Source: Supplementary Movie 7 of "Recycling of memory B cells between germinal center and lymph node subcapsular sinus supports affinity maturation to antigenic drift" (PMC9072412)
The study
The authors follow B cells activated by immunization in mouse lymph nodes, asking where germinal-centre-derived memory-like B cells go and what they meet in the subcapsular sinus (SCS), the space where incoming lymph drains.

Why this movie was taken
It looks closely at B cells near SCS macrophages. It is intravital multiphoton imaging of the draining popliteal lymph node of a living, anaesthetised Cγ1Cre mTmG mouse, 8 days after NP-CGG immunization. Green: eGFP, switched on by Cre in activated B cells ("mBC" on the opening text card). Blue/cyan: CD169, from a fluorescent antibody injected before imaging to label SCS macrophages. The card also lists mTomato (red, cells without Cre recombination, described as stroma) and collagen (grey); these may not appear in every view. A magenta line in the last frame is probably a cell track; the legend does not explain it. Z stacks were taken every 30–40 s. In the last frame the scale bar is 50 µm and the clock reads 00:46:18. Many frames are repeats.

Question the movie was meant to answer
How do the green B cells behave near CD169-labelled macrophages, and where is CD169 signal relative to them over time?

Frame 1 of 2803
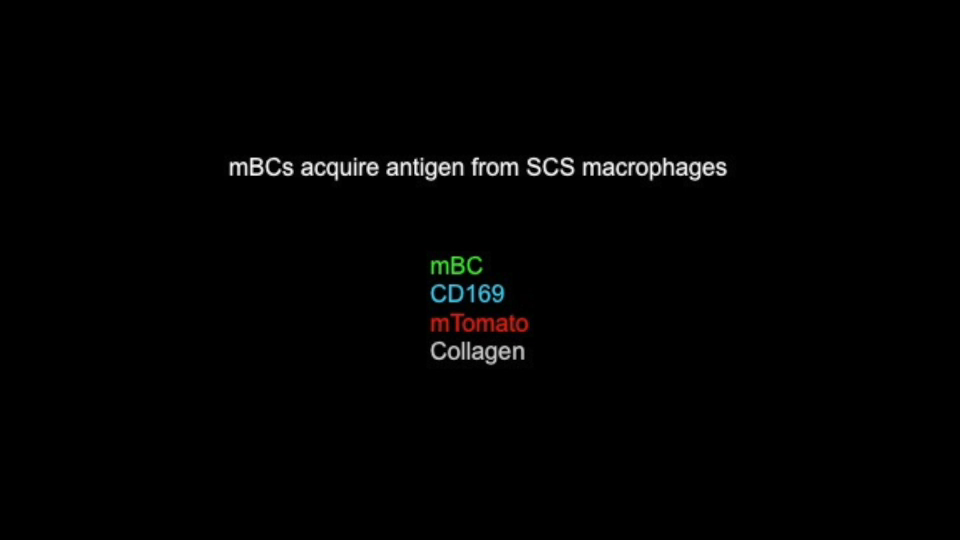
The system is the lymph-draining edge of a mouse popliteal lymph node, eight days into a response to NP-CGG. Lymph enters the subcapsular sinus beneath the collagen-rich capsule. CD169-positive macrophages line the sinus floor, and in other work they hold incoming antigen and immune complexes on their surface and pass them to B cells in the follicle below. Activated B cells transcribe the Cγ1 locus, so Cre excises mTomato and turns on membrane eGFP permanently. eGFP therefore records a history of activation; it does not by itself separate memory-like cells from germinal-centre B cells or plasmablasts, although the authors label these cells mBC. Stroma and other unrecombined cells keep mTomato.

The experiment asks whether eGFP-positive B cells scan or pause on macrophages, and whether CD169 signal ends up on them. CD169 is a macrophage membrane protein seen here through injected antibody, so its transfer would suggest that B cells pull off macrophage membrane, perhaps with attached antigen. Simple overlap in depth, shed macrophage fragments or captured antibody could look similar, and no antigen label is listed.

No tissue is visible yet: the opening card gives only the labels and the authors' conclusion that mBCs acquire antigen, which the cells have still to support.

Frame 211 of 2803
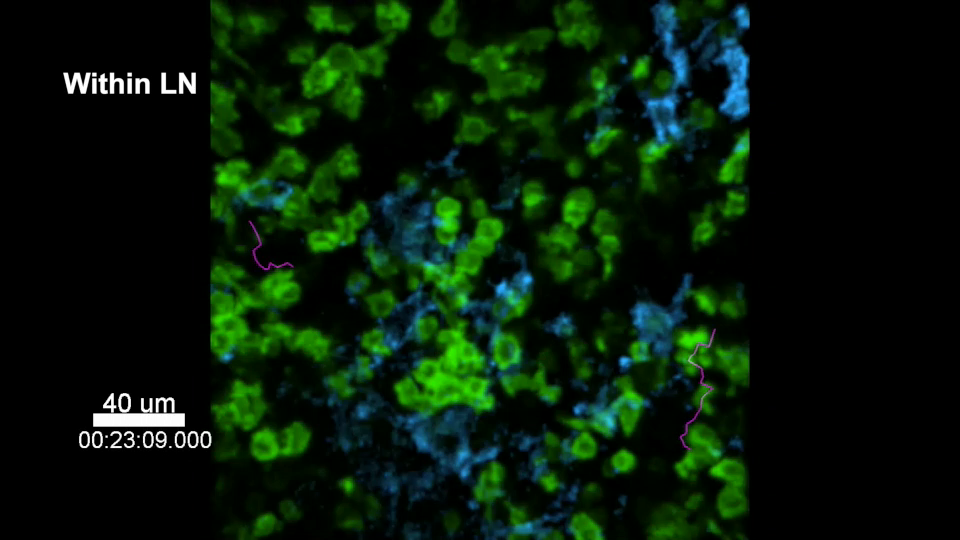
Activated B cells crowd the CD169-positive macrophage network, which gives them many chances to touch it. Across the wider tissue, eGFP-positive cells dominate one side, while CD169 forms denser, branching sheets with scattered puncta on the other, overlapping mTomato-positive stroma, and the two populations intermingle between them. Three numbered boxes and several tracks mark fields within this one piece of tissue, so close-ups of them compare places in the same node. In the first close-up, labelled as within the node, B cells about 10 µm across show eGFP rims, as expected for a membrane reporter. Some are rounded and others elongated or angular, and several pack together beside macrophage patches. This region is probably at or just beneath the sinus floor, where macrophage processes reach toward the follicle.

The magenta lines, probably B-cell tracks, bend repeatedly; the two here span roughly 25 and 55 µm, consistent with meandering migration. Their durations are not given, so speed and pausing remain unknown. CD169 signal overlaps a few eGFP-positive cells, but a single moment cannot separate captured membrane from a macrophage lying against or above them, and it does not show antigen uptake.

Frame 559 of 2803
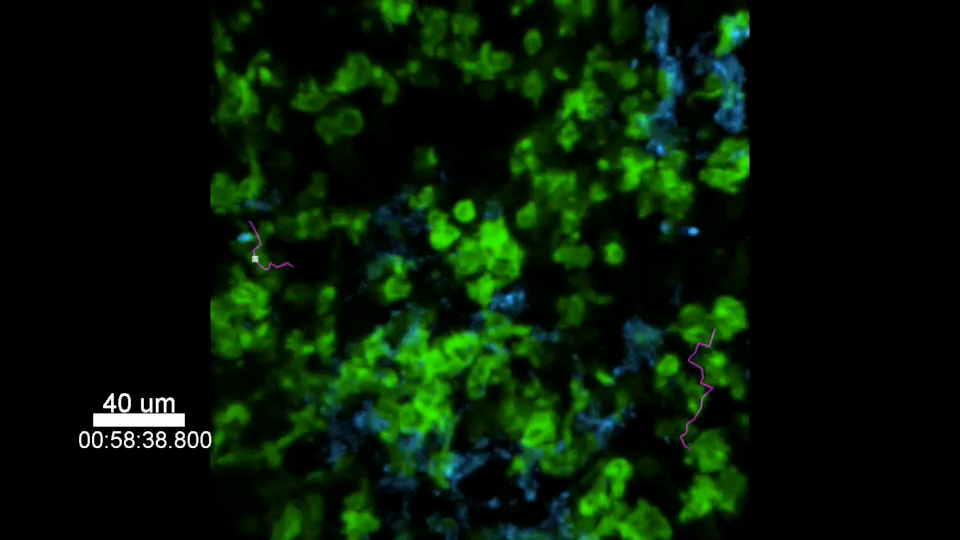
An activated B cell crawls through the macrophage network with CD169-bearing material at the tip of its drawn-out rear. From about 00:31 to 00:35 the right-hand tracked cell stretches as it moves, and a small CD169 spot, marked by the authors' arrow, sits at the tapered eGFP-positive tail, 16–20 µm behind the track marker, advancing as the cell does. That is where actin flow would gather captured membrane. The pickup was not seen, and a fine CD169 strand lies beside the starting point, so a snagged macrophage fragment is also possible.

This cell covers roughly 40 µm in 11 minutes. A second tracked cell moves about 17 µm in 4, with a bright CD169 spot about 10 µm behind its marker from 00:54:47; the arrow points there too. Both speeds, about 4 µm/min, fit active crawling rather than arrest.

The main macrophage branches hold their places. Their CD169 drops by about a third in a single time step at 00:43:59, so much of the fading is probably a change in imaging or focus, followed by slower bleaching or antibody loss. The B-cell cluster among them broadens, and other loose CD169 pieces drift without a clear eGFP rim.

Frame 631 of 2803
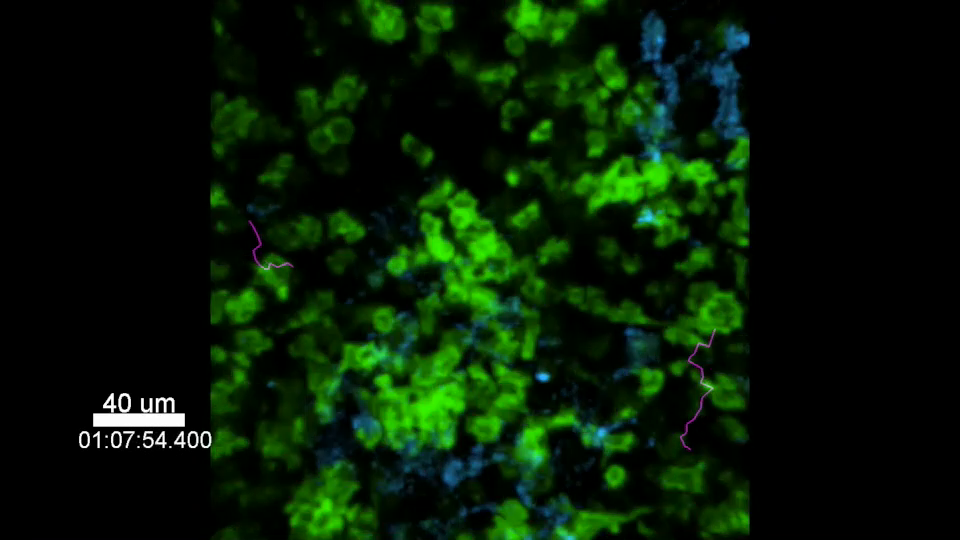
CD169-bearing material keeps moving with a tracked cell while the main macrophage network stays anchored. Beside the left-hand track, the bright CD169 spot that was already behind this cell follows its marker at 7–10 µm for another six minutes, over roughly 17 µm, fading after about 01:03. The track ends near 01:05 and the spot is soon no longer clear. The constant lag fits cargo on the rear of a crawling cell, but I cannot trace one eGFP rim from marker to spot, so captured membrane on a B cell remains probable at best; a mobile macrophage fragment could look similar.

Near the dense macrophage branches, eGFP-positive B cells bunch into a tight group. A bright CD169 piece just below holds still at first; after about 01:01, similar signal appears against the group's lower edge, with a short row of specks nearby, then a branched patch. B cells may be pulling or carrying macrophage membrane there. Another bright spot now sits in a gap without an eGFP rim, so not all loose CD169 is clearly on labelled B cells.

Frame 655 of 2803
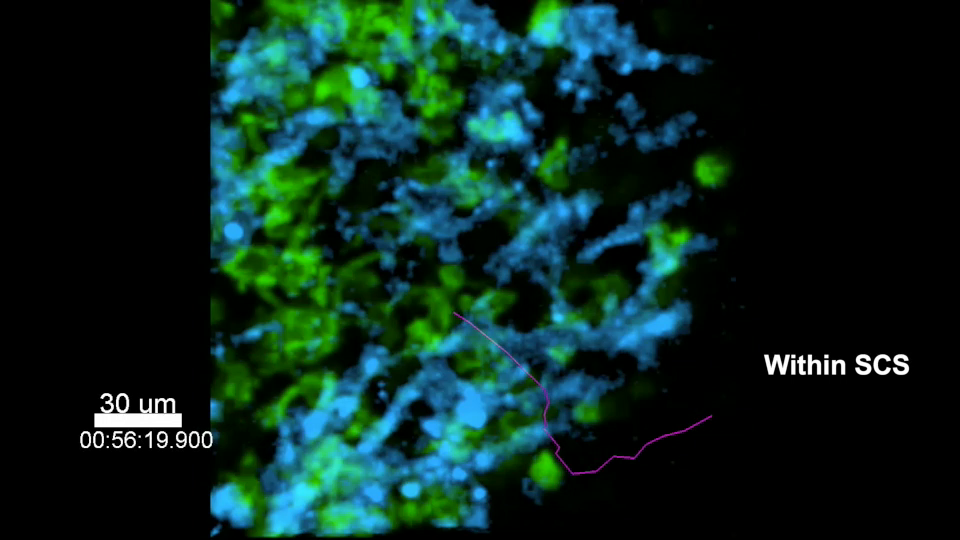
The movie now turns to activated B cells inside the subcapsular sinus itself. The field is the second box marked on the overview and its clock steps back to 00:56:19, so this is another corner of the same node rather than a later stage; the denser macrophages are a difference in place, not a response. CD169-positive cells form thick, branching strands, as expected where macrophages line the sinus and reach into lymph. eGFP-positive B cells crowd between them on one side and thin out toward the dark outer zone, probably sinus lumen or the limit of the imaged tissue. A few rounded B cells sit near or beyond the strand ends, perhaps with little to grip.

The track, probably one B cell's path, runs about 125 µm and ends about 95 µm from its start, longer and straighter than the two tracks in the node. It links the network to the open zone, but its direction and duration are not shown, so crawling and carriage by lymph both remain possible.

CD169 overlaps several eGFP-positive cells, but macrophages this dense make overlap in depth likely. No cell has moved yet in this view.

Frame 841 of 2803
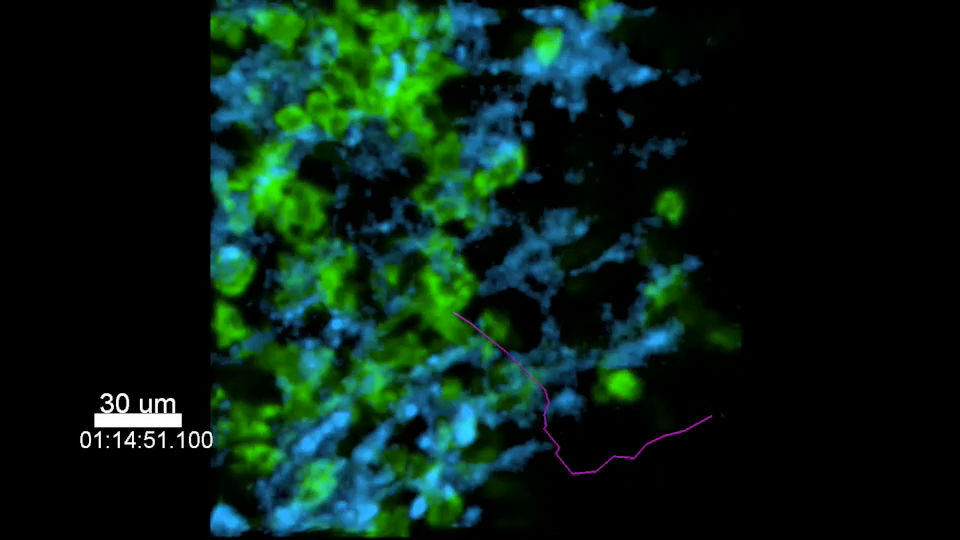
An activated B cell crawls from the open outer zone back into the macrophage network, already carrying a small piece of CD169-bearing material. The tracked eGFP-positive cell starts at the outer end of the path at 00:59, meets the first strands near 01:05 and reaches the inner end by 01:13, about 95 µm away. It moves at roughly 10 µm/min in the open zone and about 6 µm/min along the strand edge, perhaps because it grips or squeezes past macrophages, then up to 13 µm/min on the straight inner stretch. This settles the direction left open in my last note. The turns, changes of pace and inward course favour active crawling over passive carriage by lymph.

CD169 signal is visible on the cell by about 01:00, well away from any strand, and stays on its rear in successive stacks until about 01:06; the authors' arrow marks it at 01:04:49. Persistence on a moving cell in open space makes overlap in depth unlikely, so this is the strongest case so far for captured membrane. Its pickup was not seen, however, and antigen remains untested. Inside the network the patch can no longer be distinguished.

The macrophage strands keep their layout but dim, possibly through bleaching or antibody uptake, while B cells continually change places around them.

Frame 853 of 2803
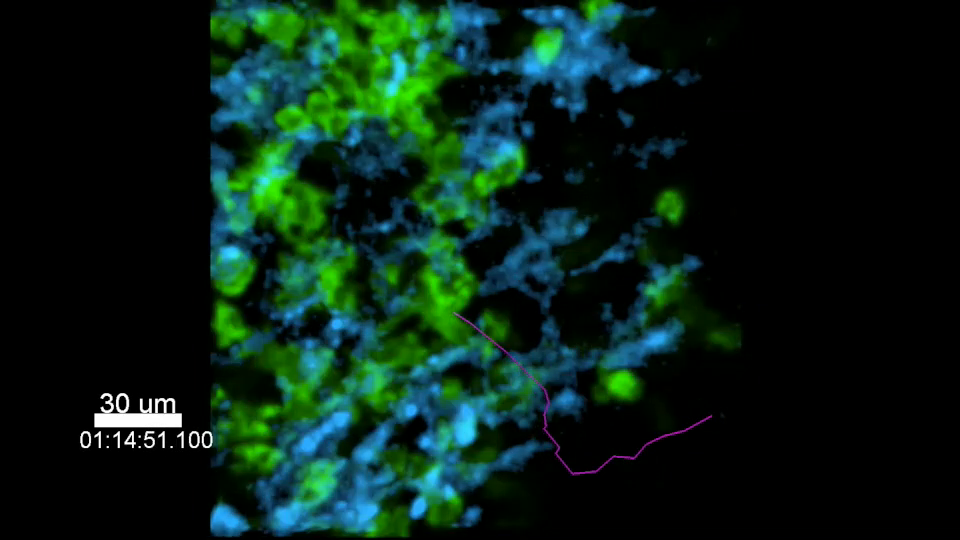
The tissue has not advanced: the clock stays at 01:14:51 and every B cell and macrophage strand holds its place because the same time point is being repeated. This stillness is not B-cell arrest or stable contact with macrophages, and it adds no evidence for or against CD169 transfer.

The held view does show where the tracked path leads. Its inner end meets a tight group of eGFP-positive B cells beside the macrophage network, so the cell that crawled in from the open zone ended its track at, or just beside, this group. The eGFP rims merge there, and no separate CD169 patch can be assigned to that cell. Whether it kept the material, lost it or took it inside therefore remains unknown.

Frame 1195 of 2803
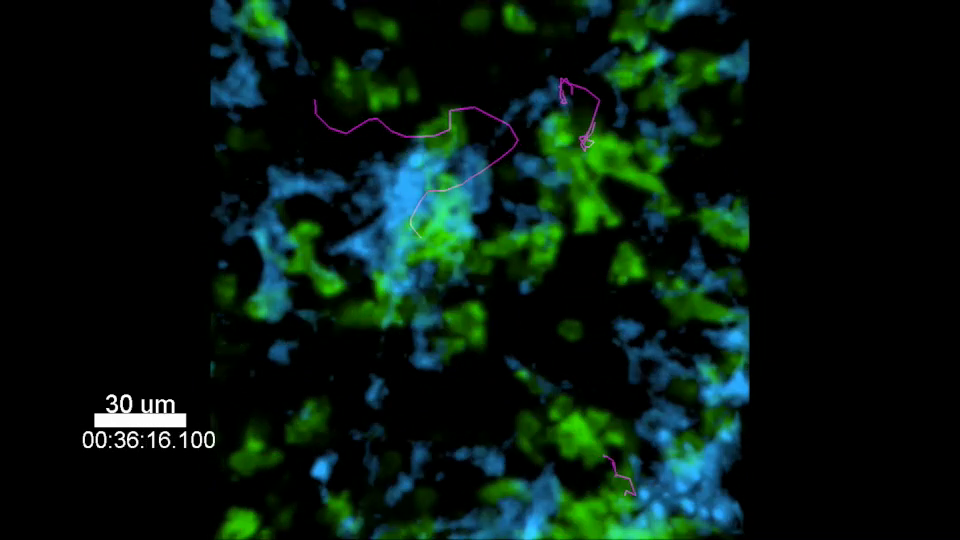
At the sinus floor, the third boxed field with its clock back at zero, CD169-bearing material comes off a macrophage beside a tracked B cell. The authors' arrow marks this cell next to a large macrophage mass. At about 3–4 minutes a CD169 bead appears at the tip of the mass; by 4:38 it lies clear of it, about 5 µm behind the cell's marker, with a fainter tail toward the macrophage, and it follows the departing cell, dimming, until about 10 minutes. The cell moves roughly 15 µm away. That order fits membrane pulled from the macrophage, although a second B cell lies against the bead and could be its carrier.

Another tracked B cell scans locally: it loops at one end of its path for about 14 minutes, runs some 20 µm at about 7 µm/min with a small CD169 spot at its rear, then loops at the other end until its track stops near 28 minutes. Adhesion or antigen could hold it in each place.

Around the central macrophages, CD169 becomes denser by about 14 minutes, and B cells then gather over it through 36 minutes, through macrophage remodelling or a shift in focus. The large mass turns dimmer and granular, possibly as macrophages retract or internalise antibody.

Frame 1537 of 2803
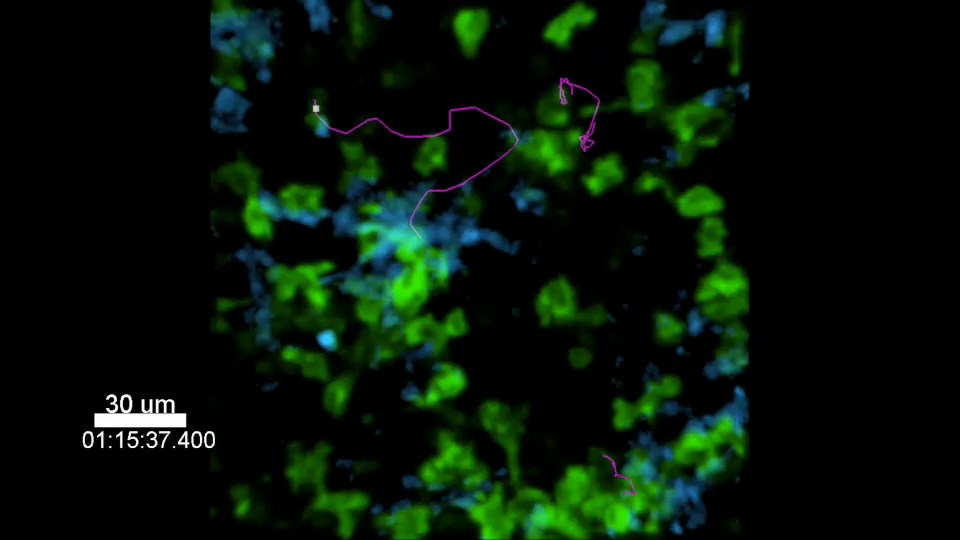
An activated B cell leaves the central macrophage mass and pulls a bright piece of CD169-bearing material out of its edge. At about 00:58 the cell's marker lies against the macrophages. From 01:02 a compact bright piece at the edge of the mass follows it outward, where the authors' arrow points, and by 01:04 it is free. The cell is then drawn out, with eGFP signal bridging marker and piece about 16 µm apart near 01:05; as it moves on, the gap shrinks to about 6 µm and the piece stays behind it in every stack until about 01:16. The path covers roughly 130–140 µm in 18 minutes, about 7 µm/min overall. Cargo at the rear fits actin-driven crawling that drags membrane backward. This is the clearest transfer so far, although antigen remains untested.

A second bright CD169 piece is drawn out of another corner of the mass from about 01:06, stays tethered by a CD169 strand until about 01:12, then rounds up, as if the strand had snapped. No eGFP rim clearly encloses it, so its puller is uncertain.

Meanwhile B cells keep turning over around the macrophages, whose sheet thins into dim branches; a one-third drop in CD169 within one time step at 00:43:59 points to an imaging change for part of this, with bleaching or remodelling later.

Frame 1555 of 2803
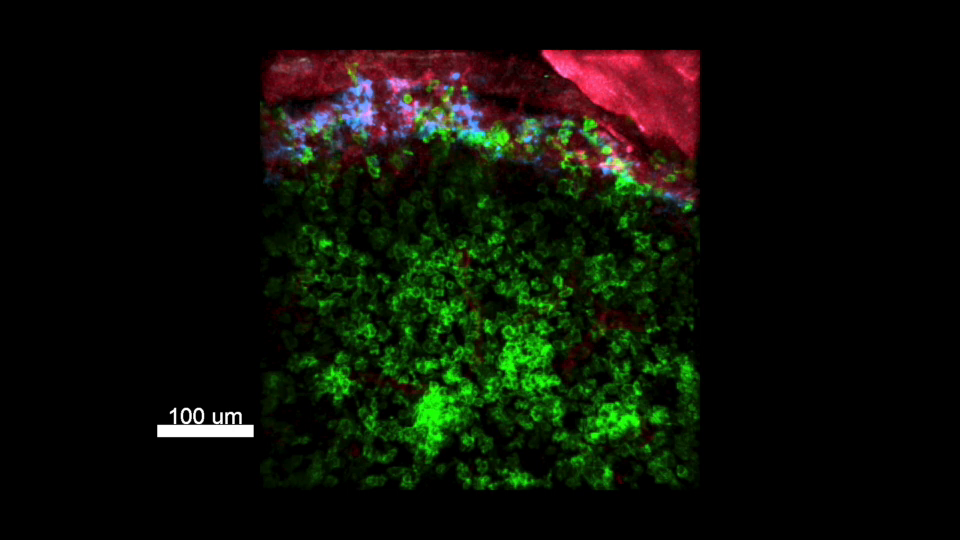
Activated B cells are populating two zones of the node at once. This new wide view, in which nothing has yet moved, shows how those zones relate. Beneath the mTomato- and collagen-rich outer tissue, CD169-positive macrophages form a band roughly 50–80 µm deep, and rounded eGFP-positive B cells sit within it. A sparser, dimmer strip separates them from a dense interior population with several brighter clusters, probably germinal-centre tissue in a follicle, though eGFP alone cannot distinguish germinal-centre B cells from plasmablasts. The layout would suit cells moving between germinal centre and sinus, but no such journey is visible.

Macrophages also overlap with mTomato, as expected for unrecombined cells, so captured membrane might carry both labels. Scattered mTomato segments deeper down are probably vessels or stroma.

In the preceding sequence, the CD169 piece trailing the departing cell had almost vanished by its last time point, 01:16:23. The cell may have left the imaged volume, so loss of cargo cannot be inferred.

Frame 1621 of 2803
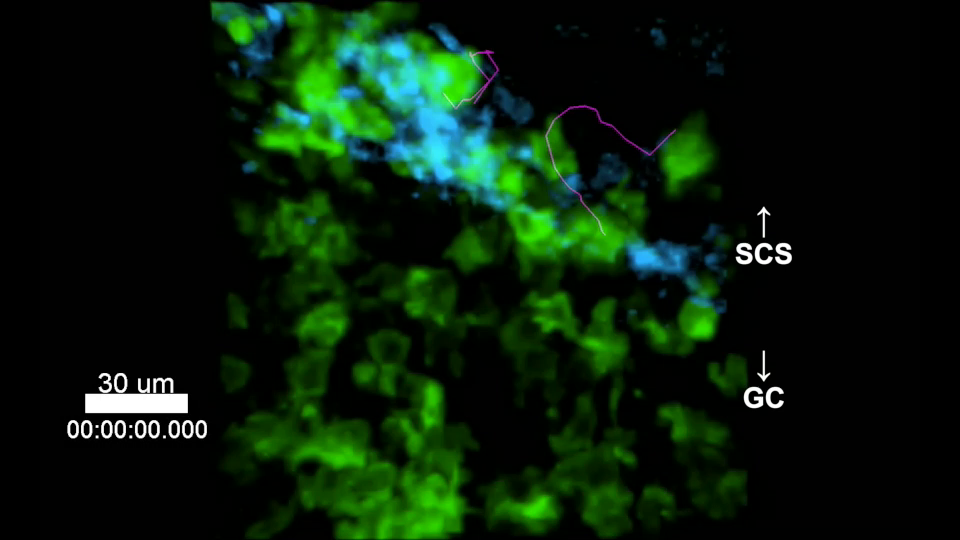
Activated B cells straddle the sinus floor here, in contact with CD169-positive macrophages on one side and facing the germinal centre on the other. The movie has enlarged one edge of the wide view and the clock reads zero, so no cell has moved yet. The authors' SCS and GC labels agree with my earlier reading that the dense interior population is germinal-centre tissue.

The two paths, probably B-cell tracks, predict different behaviours. One folds back on itself within about 15 µm beside the macrophage mass, as expected for local scanning. The other, about 80 µm long but only some 37 µm end to end, links the macrophage layer to the sinus side in a wide arc. Neither path's direction is established, so exit from or return to the layer remains open.

Faint CD169 pieces already lie outside the main layer, near the arc, so later signal on that cell need not come directly from an anchored macrophage. The dark sinus side is not empty: the wide view shows mTomato-positive tissue there.

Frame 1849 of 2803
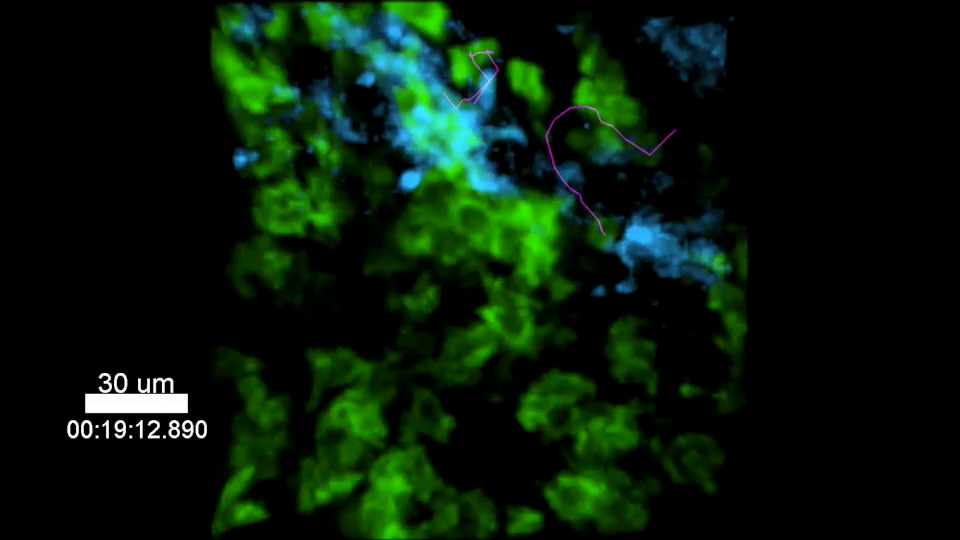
An activated B cell returns from the sinus side to the macrophage layer, apparently carrying CD169-bearing material. This settles the arc's direction: its marker is on the sinus-side arm at about 3 minutes, rounds the bend by 7 and reaches the macrophage layer by 12. The cell keeps about 8 µm/min while turning, which fits active crawling better than lymph flow. At 04:20, where the authors' arrow points, a small CD169 spot sits against its eGFP signal, well away from the main macrophages. The spot is lost between about 05:35 and 07:00, then a CD169 spot lies about 5 µm from the marker in every stack from 07:26 to 10:32, advancing with it. Retained cargo is therefore likely, but the gap breaks continuity at the point where the cell passes close to the macrophage layer, so the second spot could be newly acquired; pickup is not seen.

The anchored macrophage mass thins into a patchier network, and compact CD169 bodies appear at its edges, perhaps retracting processes or shed fragments. B cells gather densely just beneath it on the germinal-centre side, possibly through adhesion or chemoattraction, although drift in depth could contribute.

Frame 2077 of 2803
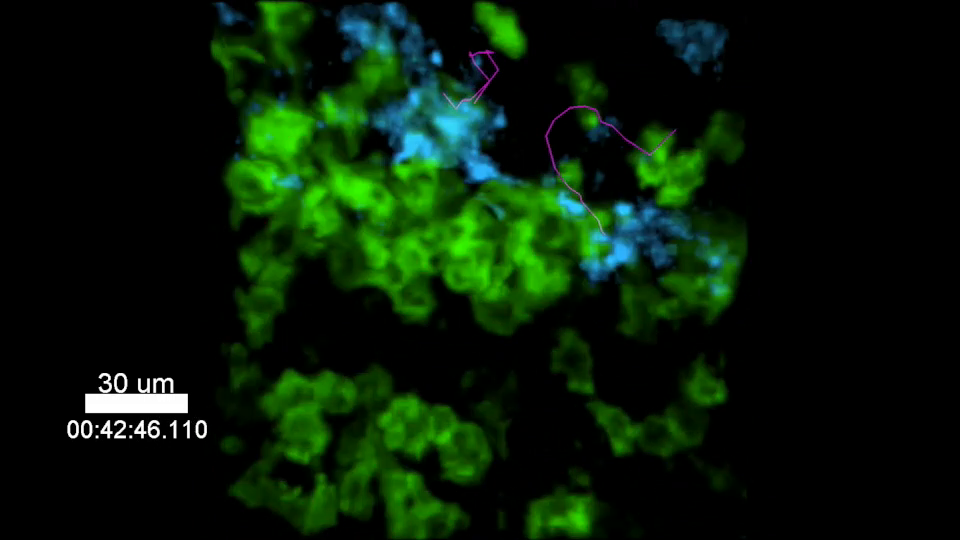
Activated B cells build up beneath the macrophage layer, so the sinus floor now looks more like a place where they collect than one they simply cross. At about 23 minutes the eGFP-positive cells there are separate and rounded. From about 31 minutes they close into a band, which by 43 minutes is some 100 µm long and up to four or five cells deep, with sparser tissue between it and the germinal-centre side. Adhesion to macrophages or attraction could hold them; in other work, EBI2 guides activated B cells to the outer follicle. Focal drift remains possible, though a CD169 patch on the sinus side keeps its place. B cells on that side come and go.

The compact CD169 body below the main macrophage mass stays put for about eight minutes, then is no longer distinct, while CD169 strands appear along the band. Macrophages may be remodelling, or B cells pulling their membrane. A thin CD169 sliver finally lies among B cells, but it could be a macrophage process.

